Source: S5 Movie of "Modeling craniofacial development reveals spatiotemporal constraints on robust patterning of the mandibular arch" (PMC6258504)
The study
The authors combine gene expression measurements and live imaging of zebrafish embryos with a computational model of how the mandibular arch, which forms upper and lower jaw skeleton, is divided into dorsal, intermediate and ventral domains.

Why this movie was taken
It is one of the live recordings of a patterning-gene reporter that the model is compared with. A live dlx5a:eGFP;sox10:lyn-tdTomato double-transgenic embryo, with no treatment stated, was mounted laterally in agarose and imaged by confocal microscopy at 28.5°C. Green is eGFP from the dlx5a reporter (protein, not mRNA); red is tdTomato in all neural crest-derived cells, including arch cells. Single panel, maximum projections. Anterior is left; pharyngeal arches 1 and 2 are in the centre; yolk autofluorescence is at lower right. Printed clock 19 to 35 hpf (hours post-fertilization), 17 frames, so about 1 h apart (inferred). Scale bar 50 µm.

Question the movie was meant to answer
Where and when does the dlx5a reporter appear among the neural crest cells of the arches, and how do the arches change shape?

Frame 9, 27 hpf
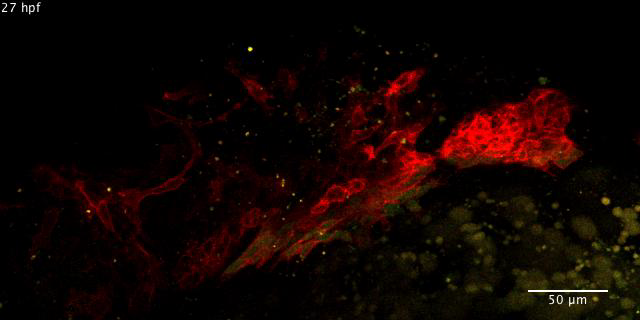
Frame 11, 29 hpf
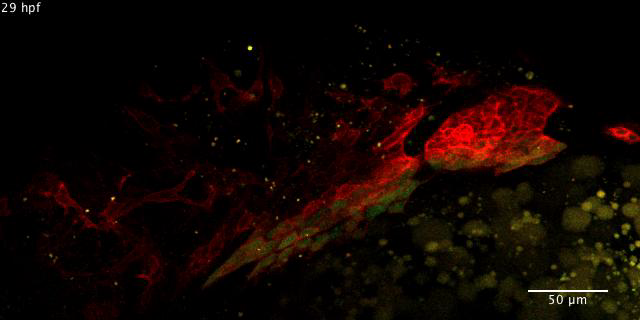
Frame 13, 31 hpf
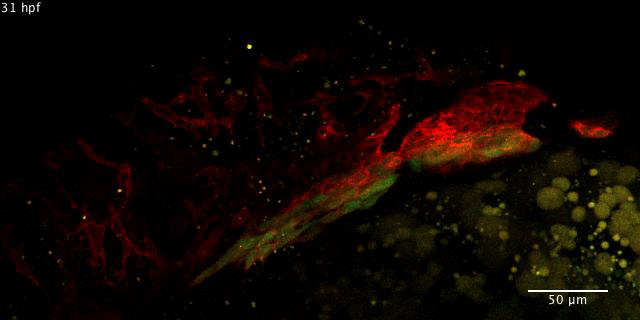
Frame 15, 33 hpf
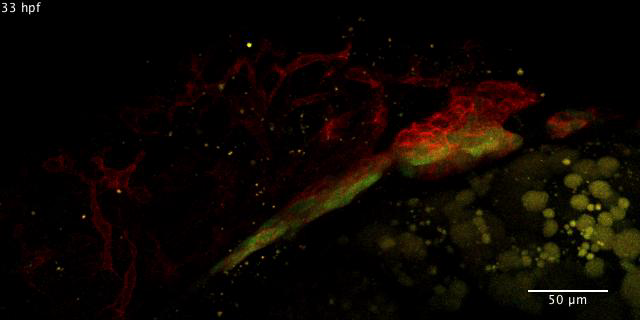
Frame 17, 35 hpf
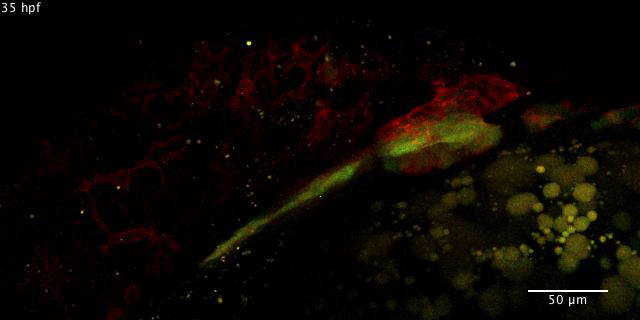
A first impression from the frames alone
Arch 1 shortens from its rear while its front tip stays nearly fixed, yet it thins instead of thickening. Seen: arch 1's rear is carried forward with arch 2 and the yolk by tens of micrometres. Its front tip moves much less, and specks near the anterior crest and one dorsal speck barely move along the anterior-posterior axis. The arch therefore shortens in projection, as if pushed against an anchored front, but its visible width also falls, steadily, until it is a rod. Established: tissue compressed along its length at constant volume should thicken somewhere, and convergent extension should lengthen it. Inference: cells or volume must move along the imaging axis, for example as the arch wraps medially or flattens into an edge-on sheet, or cells must leave view. The anchored front makes axial compression with out-of-plane reshaping a candidate, which simple drift of the whole embryo does not explain. The specks may lie in skin or agarose, which weakens them as head landmarks.

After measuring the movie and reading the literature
Jaw arch shortening is mostly lost tip signal
In one zebrafish embryo the first jaw arch seems to shorten against a fixed front and thin to a rod, but the front moves forward with the rest and then fades, and the one other embryo filmed shows neither shortening nor a rod, so the sign of compression goes away while the cause of the thinning stays open.

The first arch makes the upper and lower jaw. The reader saw it shorten from behind against a nearly fixed front yet thin to a rod, and suggested compression with reshaping out of the image plane. The test that would decide, arch depth in z-stacks, cannot be run here. All counts are one arch per embryo: this embryo, and one other in S4.

The net numbers hold. From 29 to 35 hpf the rear moves about 29 µm forward, the visible front about 3 µm, and length falls from 160 to 133 µm. But the front is not fixed. From 27 to 32 hpf front and rear advance together (about 22 and 26 µm) and length stays at 150-160 µm. About 17 of the 27 µm is lost in one step at 32-33 hpf as the front tip fades, leaving a faint stub. Then both ends advance together again. Against a pure step, about 8 µm is lost gradually before it, and stricter thresholds place the step earlier.

The thinning is present in the projection. GFP width measured against its own peak falls from about 16 to 7 µm, mostly at 32-34 hpf, while the peak rises; red flanks dim far more than the core. So bleaching alone fails.

The cause is untested. I first favoured a roll of the whole embryo because arch 2 seemed to shrink. With a brightness-relative threshold it does not (3239 to 3393 µm²), which counts against a roll. The lobe appearing under arch 2's green stripe is ambiguous. Falling sharpness in yolk and arch 2 shows that optics contribute. Loss of the tip and flanks from the visible depth remains the best account, at about 60%, with real arch 1 reshaping next at 24%.

S4 shows forward movement without shortening or a rod (0 of 1): outline lengths 125, 133, 133 µm, and the red band just above its ventral edge keeps its relative brightness. Its tip is at the frame edge, and its far dorsal bands do dim.

The paper says the arch elongates, yet its outlines of this embryo shorten from 147 to 121 µm, undiscussed, and at 35 hpf still enclose dim tissue above the rod (Fig 3P-T). A fixed embryo at 32 hpf has a similar thin ventral strip below a broad arch.

The nearest paper, PMC3691169, reports first-arch shortening along the body axis and forward cell flow, with dorso-ventral lengthening. Left over is a late narrowing in one of two live embryos, of unknown cause.

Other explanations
1) Axial compression against an anchored front with bulging out of plane (about 8%). For: net 27 µm shortening, ~8 µm of it gradual in frames 11-14. Against: the front advances ~22 µm with the rear in frames 9-14 and both advance again in 15-17; most loss is a fading step; 0 of 1 other embryos shorten. Depth untested. 2) Bleaching alone (about 5% as sole cause, a contributor). For: arch 2 red mean 136 to 86 and head crest 58 to 29. Against: unequal loss in flanks and core, and GFP width halves against its own rising peak. 3) Real reshaping of arch 1: narrowing, inward turning as growth, or published AP convergence and anterior flow (about 24%). For: arch 2 keeps its projected size while arch 1 narrows, so the change is specific to arch 1; AP shortening and anterior flow are published. Against: the published change lengthens the arch dorso-ventrally, and S4 does not narrow. 4) Cell loss (about 3%): untested; the paper reports cell number roughly doubling in other embryos.

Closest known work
PMC3691169 (opened) is nearest: zebrafish arches, particularly the first, shorten along AP and lengthen along DV in 24-28 hpf, and time-lapse from 24 to 32 hpf shows anterior flow of ventral arch 1 cells. Same: AP shortening and forward movement. Different: thickening rather than thinning, and earlier. What is left as new: only the late narrowing to a strip at 32-34 hpf, in 1 of 2 live embryos, with no depth data. PMC6461694 (opened): mouse mandibular arch mid-portion narrows and elongates by 3D intercalation; same narrowing, but mouse, with elongation and 3D data. PMC5739505 and PMC479042: abstracts only, not opened.

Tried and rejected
My earlier claim that arch 2 also shrinks, used as evidence for a roll, is withdrawn: it vanishes with a brightness-relative threshold. S4 arch 2 red-only area falls 1936 to 1732 µm² and minor axis 40 to 29 µm, but the mask is cut by growing hand2 GFP, so it is not interpreted. Far dorsal bands in S4 (50-60 µm) do fall relative to the ventral band, 0.34 to 0.19, so some dorsal dimming occurs there too. Rejected: fixed red-threshold width (bleaching) and FWHM by thirds (noisy); automatic speck tracks (few kept); summed signal as volume (projection). Speck count near the ventral front rises 2 to 15-21 but was 22 in frame 1, so no evidence of a plane change.

